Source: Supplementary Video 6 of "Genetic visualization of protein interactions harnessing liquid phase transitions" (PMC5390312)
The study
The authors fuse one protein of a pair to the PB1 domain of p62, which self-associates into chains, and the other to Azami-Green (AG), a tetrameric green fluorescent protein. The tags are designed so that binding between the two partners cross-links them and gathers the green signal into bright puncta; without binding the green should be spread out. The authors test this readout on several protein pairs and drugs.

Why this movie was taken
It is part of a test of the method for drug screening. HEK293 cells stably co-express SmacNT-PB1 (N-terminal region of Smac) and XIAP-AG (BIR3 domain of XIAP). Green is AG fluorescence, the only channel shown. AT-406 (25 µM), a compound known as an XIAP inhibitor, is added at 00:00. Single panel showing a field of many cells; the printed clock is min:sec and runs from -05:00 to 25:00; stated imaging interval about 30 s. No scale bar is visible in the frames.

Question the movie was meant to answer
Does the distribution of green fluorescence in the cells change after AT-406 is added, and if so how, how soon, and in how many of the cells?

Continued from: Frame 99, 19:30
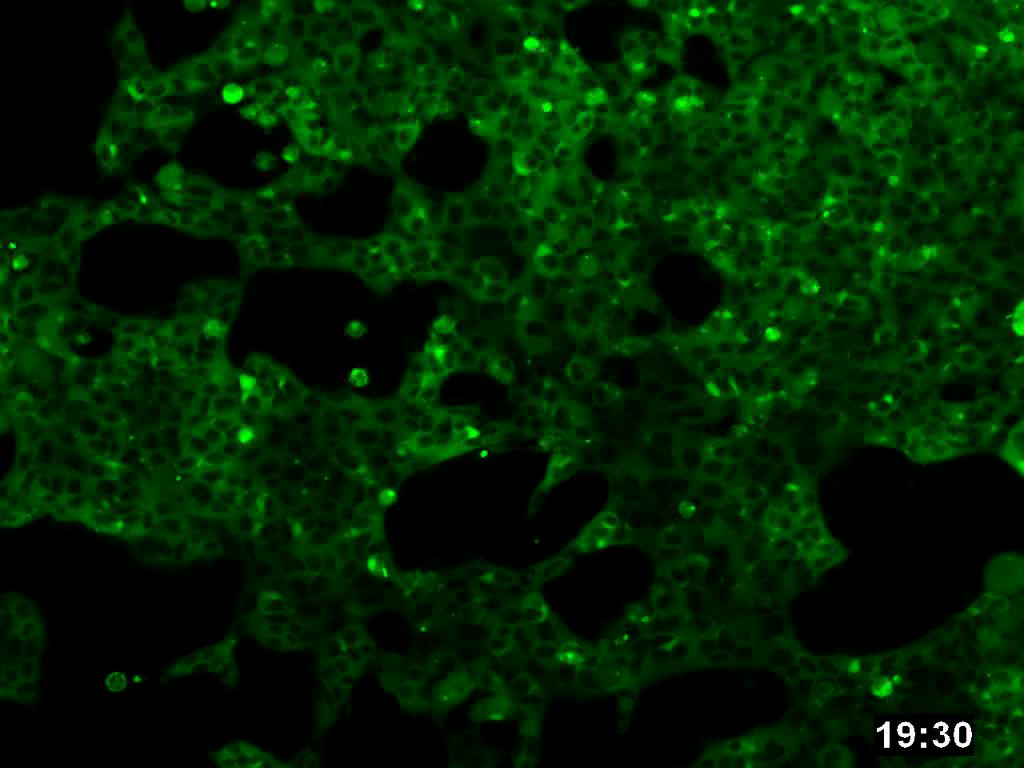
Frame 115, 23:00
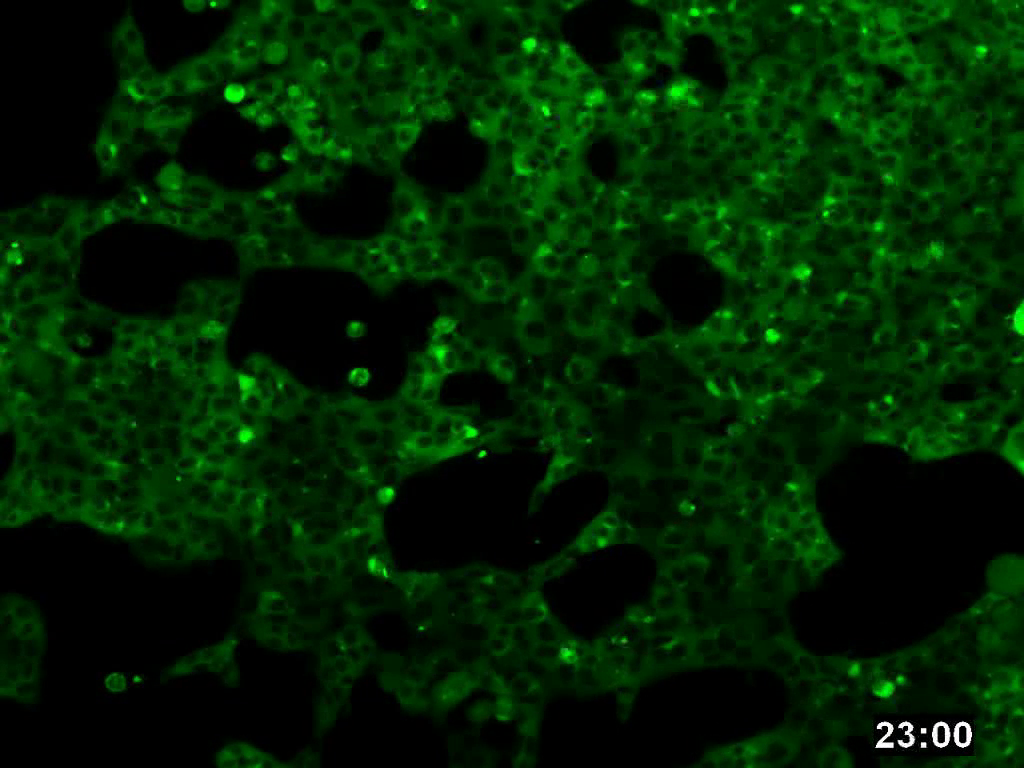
The Smac–XIAP system stays at its drug-bound plateau: for these three and a half minutes most cells keep XIAP-AG diffuse in the cytoplasm around dark, probably nuclear, centres, and puncta neither return nor decline further. With the haze steady, AT-406 probably still holds most BIR3 grooves. Without washout, this movie cannot show whether the network could reassemble.

The clearest event is cellular. The loose bright cell that has been crossing the right half since about 05:30 is elongated or two-lobed near the round gap at 19:30–20:00, moves on by about one cell width, and pulls together by 21:00 into a compact, brighter body. It is roughly cell-sized and its neighbours do not change, so rounding probably stacks more XIAP-AG into the light path, rather than renewed binding. It stays a single body and keeps travelling, so a loosely attached cell changing shape as it moves is likelier than division; early death cannot be excluded. The gaps widen a little more, but the rest of the layer stays attached.

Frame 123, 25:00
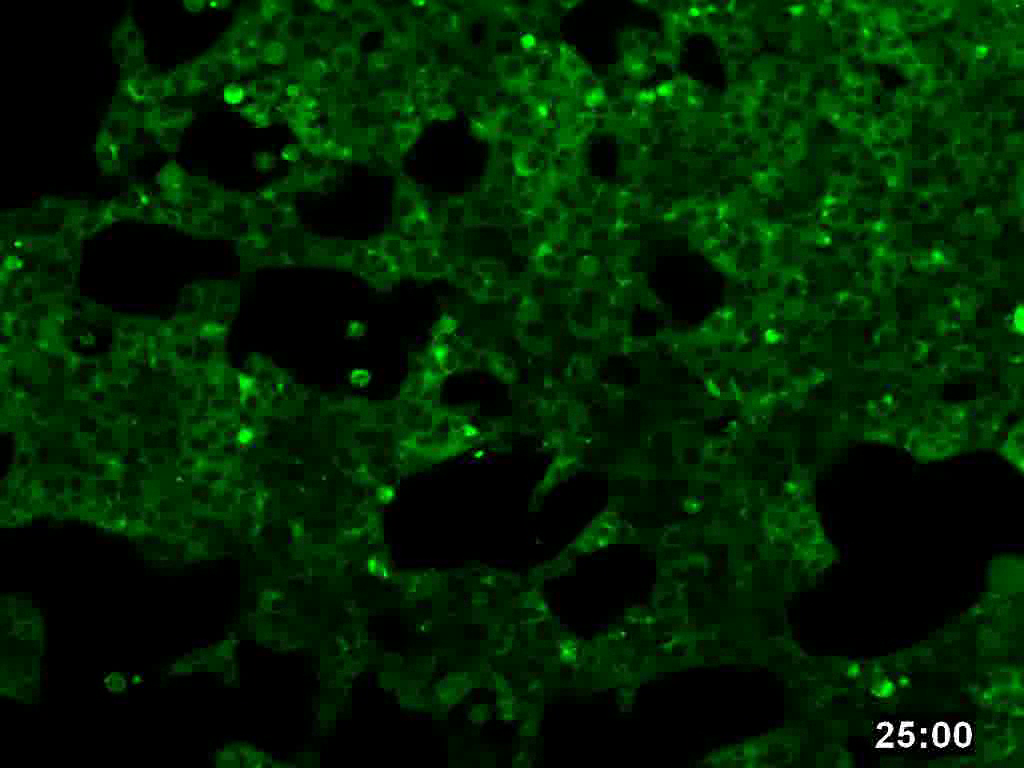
The Smac–XIAP system ends the movie at its drug-bound plateau. Through 24:30 XIAP-AG stays diffuse around dark, probably nuclear, centres, with no return of puncta, so AT-406 probably still blocks most BIR3 grooves. The blurring and dimming at 25:00 is blocky compression, not late dissolution or protein loss.

The loose bright cell in the right half stretches again from about 23:30 and moves on by less than its own width by 24:30, looking smaller. Since 05:30 it has covered about seven cell widths, so it is probably drifting or crawling over the layer; bleb or fragment formation in a dying cell remains possible. Its neighbours stay attached, although cell-free gaps have grown from about 22% of the field before the drug to about 28%.

Overall, dispersal began between 01:00 and 04:00, had dimmed about five in six puncta to less than half by 07:00, was nearly complete by 11:30 and reached nearly all cells. The stable pre-drug baseline supports AT-406 competition, but a vehicle control would be needed to exclude effects of addition itself.

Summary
In these HEK293 cells, the Smac N-terminus docks into XIAP's BIR3 groove and joins PB1 chains to AG tetramers, so binding condenses both proteins into puncta. Before the drug, 98% of puncta hold their brightness, showing that the assemblies do not disperse on their own over minutes. After AT-406, puncta dim slightly at 03:00–03:30; by 04:00 more than a third have lost over half their brightness, and by 07:00 about five in six, including the lagging dense part of the layer. As puncta fade, cytoplasmic haze rises around dark, probably nuclear, centres and total fluorescence does not fall, so XIAP-AG is probably released rather than destroyed. AT-406 is a known Smac mimetic that targets XIAP (PMC6294826), and competition for BIR3 probably breaks the cross-links. Dispersal is nearly complete by 11:30 and holds at a plateau until the end, without re-formation. A few specks, already present before the drug, and bright rounded cells persist. One bright, loose cell travels about seven cell widths across the layer after 05:30. Most cells stay attached, although cell-free gaps widen.

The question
Yes: AG fluorescence changes from puncta to diffuse cytoplasm after AT-406. The movie answers this clearly for direction and approximate timing, and partly for numbers and cause. Frames from -05:00 to 01:00 give the punctate state; loss begins between 01:00 and 04:00, covers nearly the whole layer by 07:00, and reaches a near-plateau by 11:30. Video compression refreshes detail only about every three minutes, so steps between those times cannot be timed more finely. About nine in ten puncta lose over half their brightness and by eye nearly all cells respond, but crowding prevents an exact cell fraction. Competition at BIR3 is the best explanation, and matched p53–Mdm2 assemblies of this design dissolve only with inhibitors of their own contact (PMC6884555). Without a vehicle or inactive-compound control this movie alone cannot prove it.

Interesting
1. Two things delay loss. At 04:00 about four-fifths of the largest third of puncta survive but only half of the smallest third, as expected if large assemblies have bonds in reserve. Separately, small and medium puncta of the same size survive better in the dense, nearly gap-free upper right than elsewhere, a difference gone by 07:00. Slower drug arrival or local expression level could set that regional lag; assembly size cannot fully explain it. The lag is fairly certain, its cause is not. Uniform perfusion and per-cell dissolution times plotted against AG intensity would separate these.

2. Released XIAP-AG still leaves the probable nuclei dark at 24:30. In the paper's nutlin-3 movie, AG-MDM2 released in HeLa cells also leaves the nucleus dark, so the AG tetramer is probably too large for passive nuclear entry, whichever partner it carries. Small leftover Smac–XIAP complexes are now a less likely explanation. A nuclear stain and a monomeric tag would test this.

3. Cell-free gaps are nearly steady before the drug, then grow from about 22% to 28% of the field by 24:30, most of it after 01:00. One small gap beside the central gaps was already opening by 01:00. Cells may be contracting or loosening their adhesion, from handling, light or drug. The widening is fairly certain, its cause is not. Vehicle and unilluminated controls, with caspase and membrane markers, would test it.

